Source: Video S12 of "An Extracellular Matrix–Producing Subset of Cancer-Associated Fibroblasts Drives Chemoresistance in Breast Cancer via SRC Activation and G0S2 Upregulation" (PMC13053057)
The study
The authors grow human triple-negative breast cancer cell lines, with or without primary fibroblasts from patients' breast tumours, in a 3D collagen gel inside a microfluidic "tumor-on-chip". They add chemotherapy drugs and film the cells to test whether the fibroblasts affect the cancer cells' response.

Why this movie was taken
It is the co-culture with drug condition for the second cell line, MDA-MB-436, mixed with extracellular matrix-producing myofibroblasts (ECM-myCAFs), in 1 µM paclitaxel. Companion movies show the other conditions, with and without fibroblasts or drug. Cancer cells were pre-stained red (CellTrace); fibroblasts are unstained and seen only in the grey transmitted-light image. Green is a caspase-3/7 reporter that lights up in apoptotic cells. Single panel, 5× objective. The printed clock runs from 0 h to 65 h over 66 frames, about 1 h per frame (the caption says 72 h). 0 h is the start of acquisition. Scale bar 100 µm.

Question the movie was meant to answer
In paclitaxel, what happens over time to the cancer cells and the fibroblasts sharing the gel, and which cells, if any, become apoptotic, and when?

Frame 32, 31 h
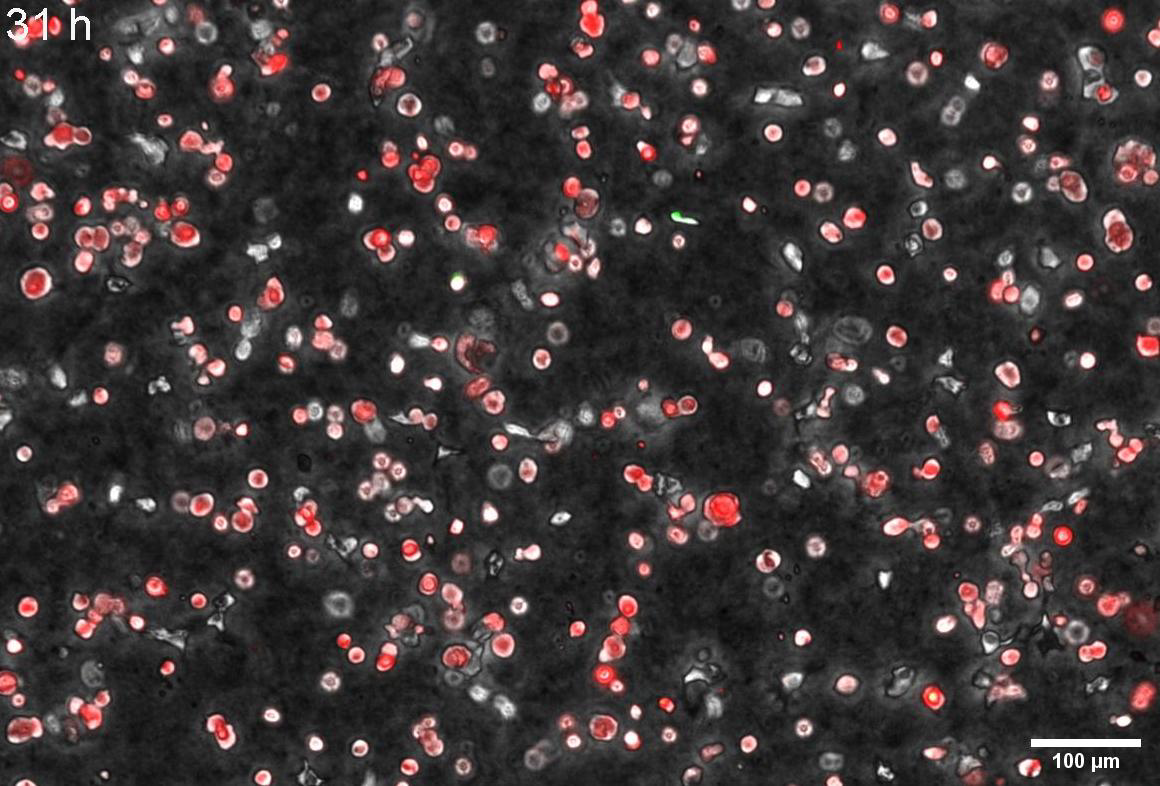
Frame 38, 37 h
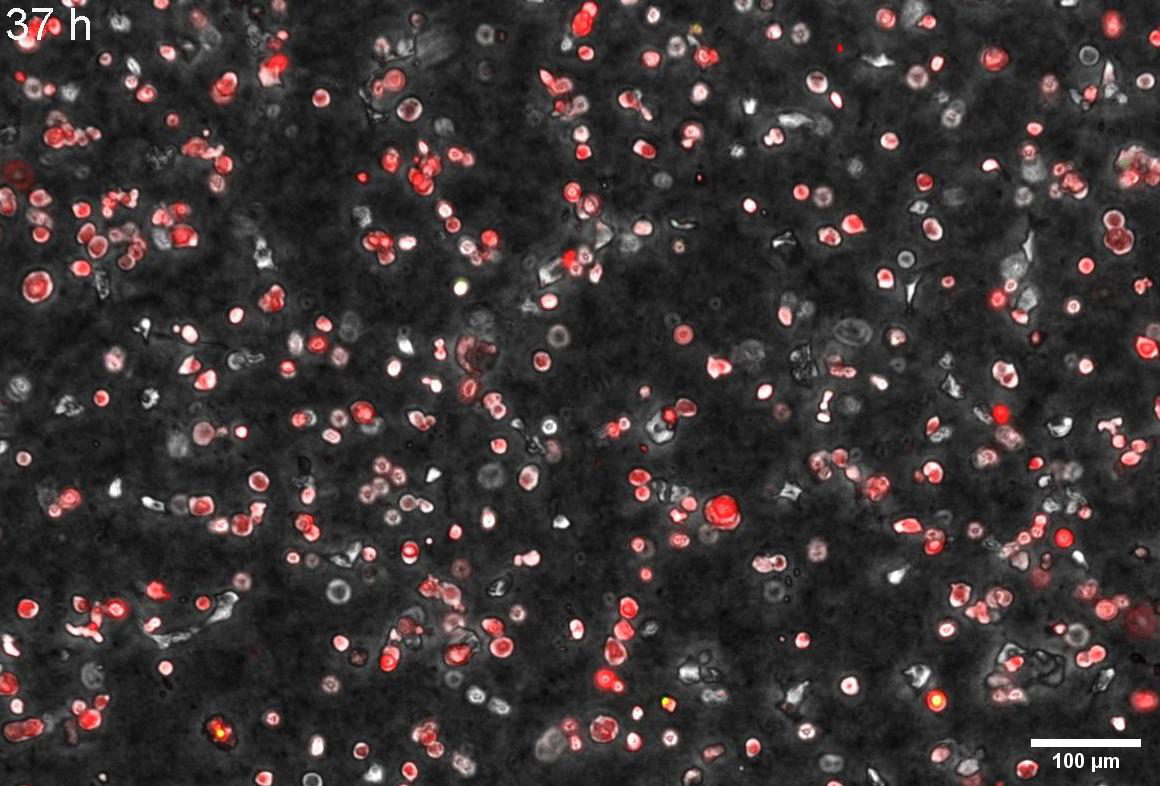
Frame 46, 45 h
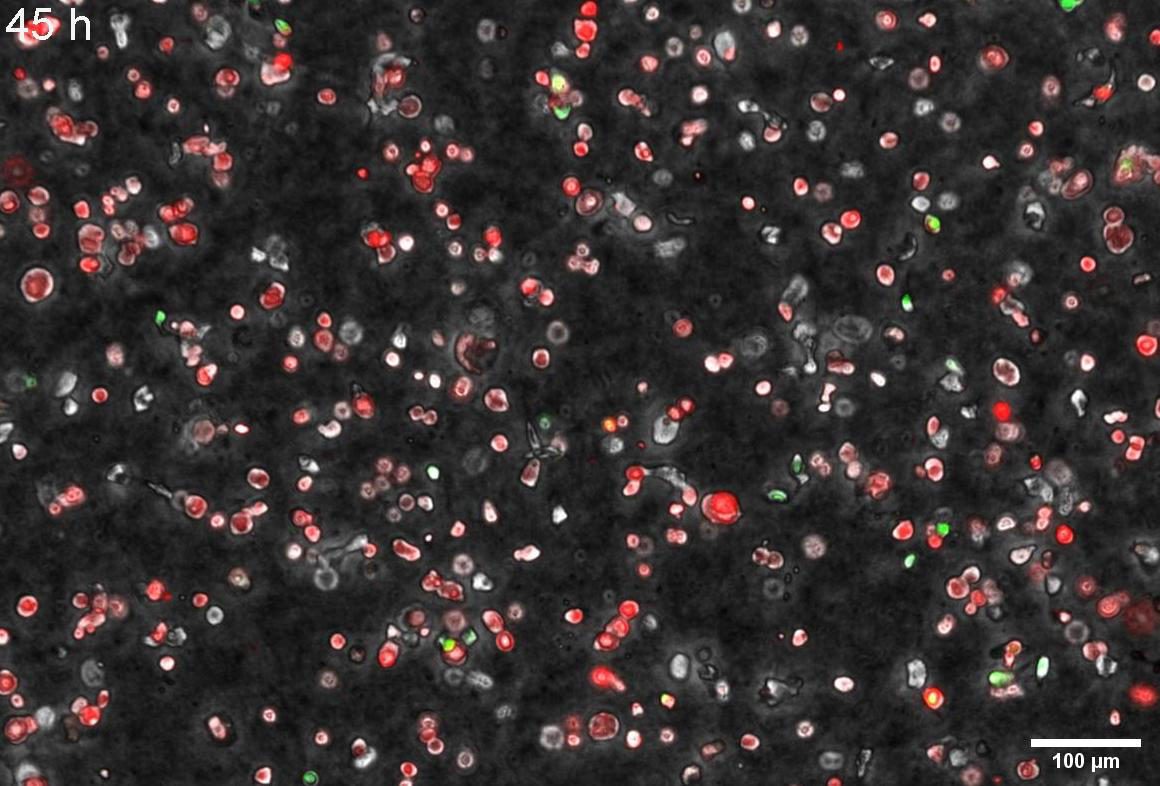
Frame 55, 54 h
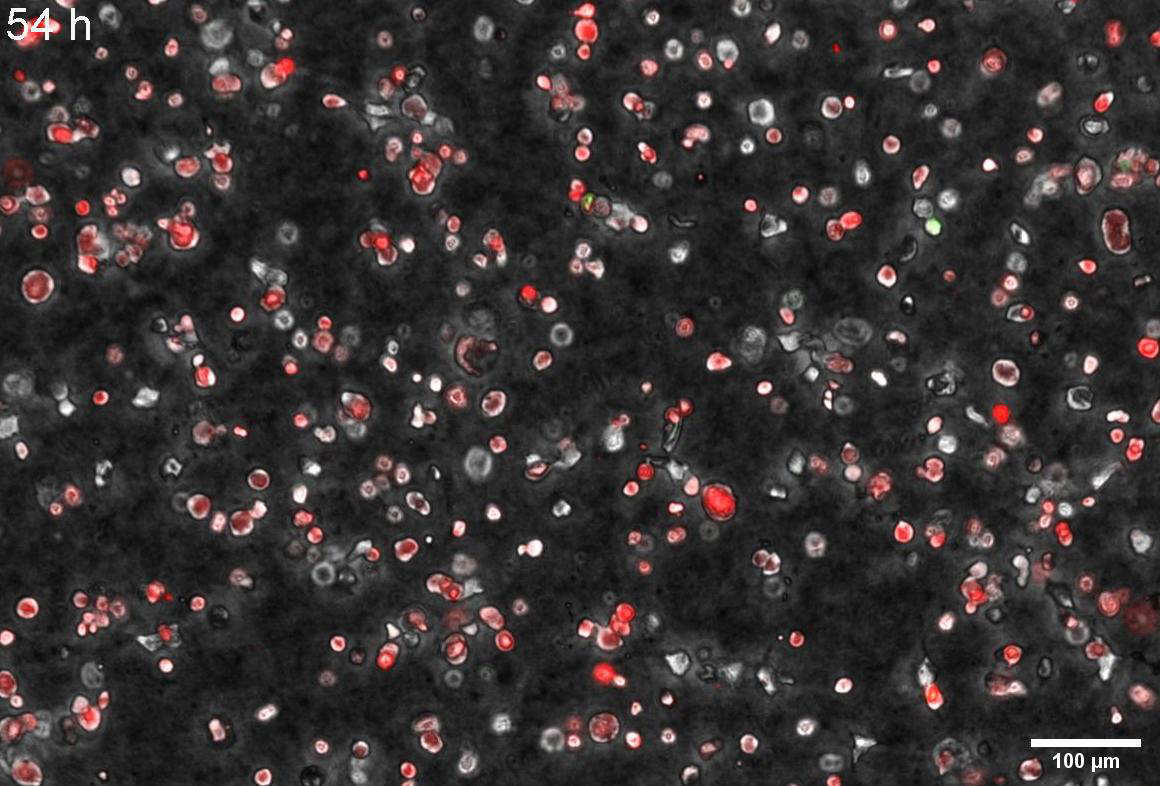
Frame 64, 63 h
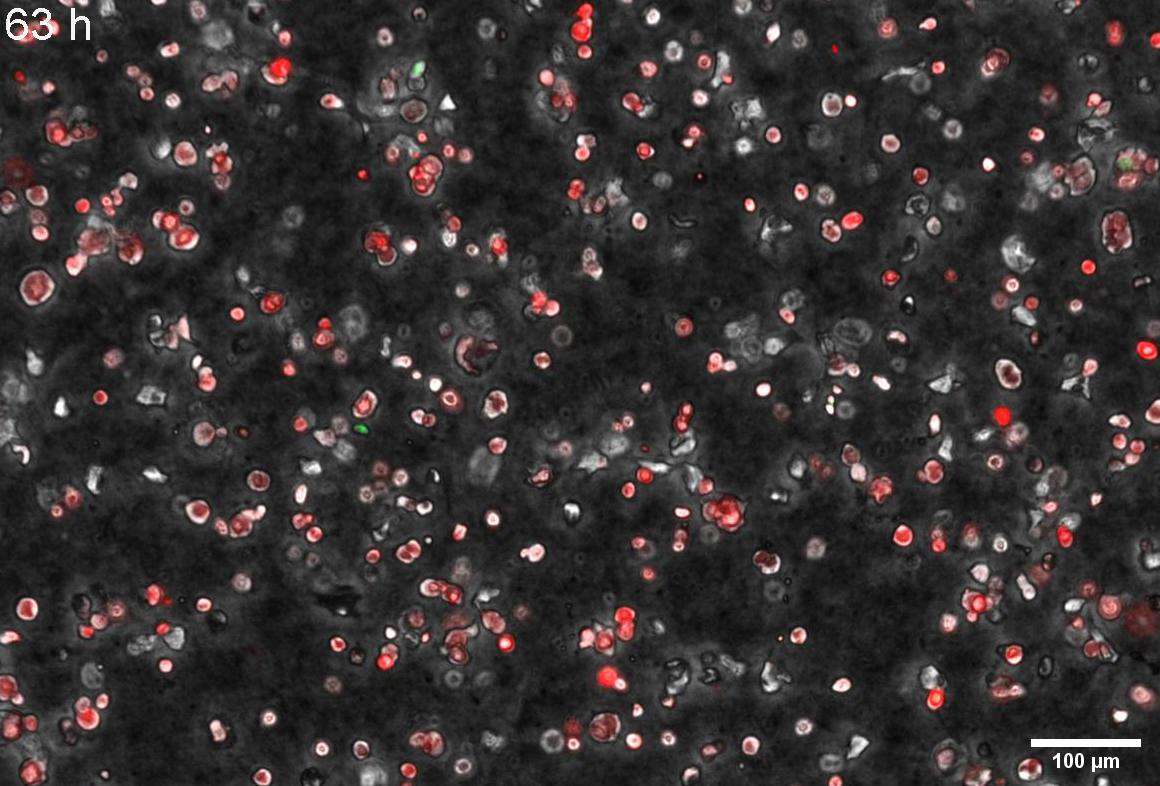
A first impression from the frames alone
Delayed, clustered CAF apoptosis at 41-45 h, often with retraction before caspase activation. Frames: few bodies are positive before 41 h and about twenty at 45 h, most without CellTrace, several traceable to CAFs that shrank first; only two or three remain by 54 h. The notes report no comparable burst in the companion movies. Established: paclitaxel toxicity mainly follows passage through mitosis, which predicts staggered death, and adherent cells can die when they lose adhesion. Inference: a delayed shared trigger, such as anoikis after failed re-adhesion, factors from dying cancer cells, or a chip fault. It may be specific to drug plus co-culture, but only one field shows it.

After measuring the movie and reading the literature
Unstained cells die together around 41–47 hours
In one paclitaxel-treated co-culture field, 28 cells or cell parts (21 without cancer-cell dye, about ten of them clearly fibroblasts) switched on a death reporter within seven hours after two quieter days; none of five companion movies shows this, but there is only one field and the trigger is untested.

What cannot be tested comes first: one field shows this, no replicate is supplied, and the trigger is unknown.

The observation itself holds. For 41 h the field has only scattered caspase-positive cells. Then 28 of 72 onsets fall within frames 42-48, nine in frame 43, and green has nearly gone by frame 55. The cluster survives three detection thresholds and a null in which death becomes steadily likelier. None of five companion movies shows it: untreated co-culture, doxorubicin co-culture, MDA-MB-231 co-culture in paclitaxel, CAFs alone in paclitaxel, and, before its last hours, cancer cells alone in paclitaxel. Green background and frame differences are steady through the burst.

Who dies is mixed. Twenty-one of 28 events lack cancer dye, against 14 of 55 in the cancer-only movie, so dye-poor cancer cells cannot account for most of them. Backtracking shows about ten clear CAFs, about six round unstained cells of unknown identity and about eight stained cancer cells among 30 tracks. Fragment merging reduces 28 events to 24 sites. They are spread over the field.

CAFs do shrink first, but only zero to one hour before the reporter, as in ordinary apoptosis. A field-wide retraction at frame 22 was followed by no burst at that time. Anoikis is therefore not supported. A death factor passing between neighbours is not supported either: a weak space-time signal disappears once fragments are merged (p about 0.2, low power).

A chip-level disturbance is the leading rival. S12 jumps at frames 22 and 26 and its contrast drifts until frame 43; the S11 chip ends with 66 apparent positives in one frame under a wave of green medium. Against this, nothing abrupt happens in S12 at 41 h, S11 is quiet then, and S8 jumped without a burst. Synchrony suggests a shared trigger (0.65), but whether it was technical or biological is inference.

The paper calls paclitaxel's effect on CAF apoptosis very mild and plots it only with MDA-MB-231, near 3% per 10 h at its co-culture peak. Fig. 2L shows a 50-h peak for this very condition, as cancer-cell apoptosis in 10-h bins. The nearest other paper opened reports transmissible cancer-cell death on this platform. What is left as new is one dye-poor, CAF-including, hour-scale wave. The deciding check is the other two positions of the gel, which Methods say were filmed, then replicate chips.

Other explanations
Triggers (sum to 1). 
1. Chip or culture stress specific to S12 (0.43). For: jumps at frames 22 and 26, dark spindle area 44 to 29 at frame 22, contrast drift to frame 43; S11 ends with 66 apparent positives in one frame under a green medium wave, so this platform can produce false synchrony. Against: jumps precede the burst by 16-20 h and may be missing time points; S8 jumps at frames 28 and 64 without a burst; S11 is quiet at 41-47 h, so a shared incubator fault is unlikely if the two were run together, which is not documented. 
2. Delayed paclitaxel death on a common intrinsic clock, or chance (0.35). For: late death in Fig. 2L. Against: rising-hazard null rejected at three thresholds; CAFs alone in paclitaxel (S16, maybe another donor) give no burst. 
3. Factors from dying cells (0.14). For: raw Knox test p=0.011-0.016; PMC8034728 reports transmissible cancer death. Against: after merging fragments within 35 or 50 px the test fails (p=0.18-0.21; few pairs, low power); nearest-neighbour distance 116 vs 118 px, p=0.44. 
4. Anoikis after failed re-spreading (0.08). For: several CAFs were spread at frames 38-41 then shrank. Against: shrinkage leads green by only 0-1 h; mass retraction at frame 22 and rounding in S16 gave no burst; stained cells join. 
Identity: dye-poor cancer cells as the main source (0.12). For: S11 yields 14 of 55 dye-poor events; about 6 of 30 tracks ambiguous. Against: 21 of 28 is far above that share (p=2e-5) and about 10 tracks have CAF shape. 
Display, splice or gain artefact (<0.03): checks.

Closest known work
Nearest opened: PMC8034728 (passages), same group and platform: drug- or T-cell-induced cancer-cell death promotes death of nearby cancer cells, and a late burst in T-cell co-culture is mentioned. Same: clustered death on chip. Different: cancer cells counted, doxorubicin or T cells, no CAF death wave, and our spatial test does not support transmission after merging fragments. PMC13053057 (source, opened): same condition, mid-course peak in Fig. 2L and mild CAF apoptosis; no synchronous CAF death. What is left as new: the dye-poor, CAF-including composition and hour-scale synchrony of one wave, in one field. Not opened, abstracts only: PMC4914288 (docetaxel/doxorubicin detachment and caspase, cancer cells), PMC4482748 (CAF HGF lowers paclitaxel apoptosis of lung cancer cells on chip).

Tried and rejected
Went against a biological shared-trigger reading: Knox clustering disappears after merging fragments (24 sites p=0.20-0.21; 21 sites p=0.18-0.21); no spatial clustering of unstained events (p=0.44); about 8 of 30 tracks are stained cancer cells; dye-poor events also occur in cancer-only S11, 14 of 55; field-wide jumps at frames 22 and 26 and contrast drift in S12; false-synchrony event in S11. Went against a chip fault: no jump at frames 42-48; S11 quiet then; S8 jumps without burst. Stage shift shared by S11 and S12: correlation -0.09, p=0.50; focus metric weakly correlated, 0.33, p=0.006. Limits: S16 is patient #10, S12's donor is not stated in its caption; display scaling differs between movies, and S8 has only 4 dye-poor events at threshold 35, so its negative is weaker; S3, S4, S7, S9, S13-S15 not opened. Three searches gave no CAF burst in paclitaxel.

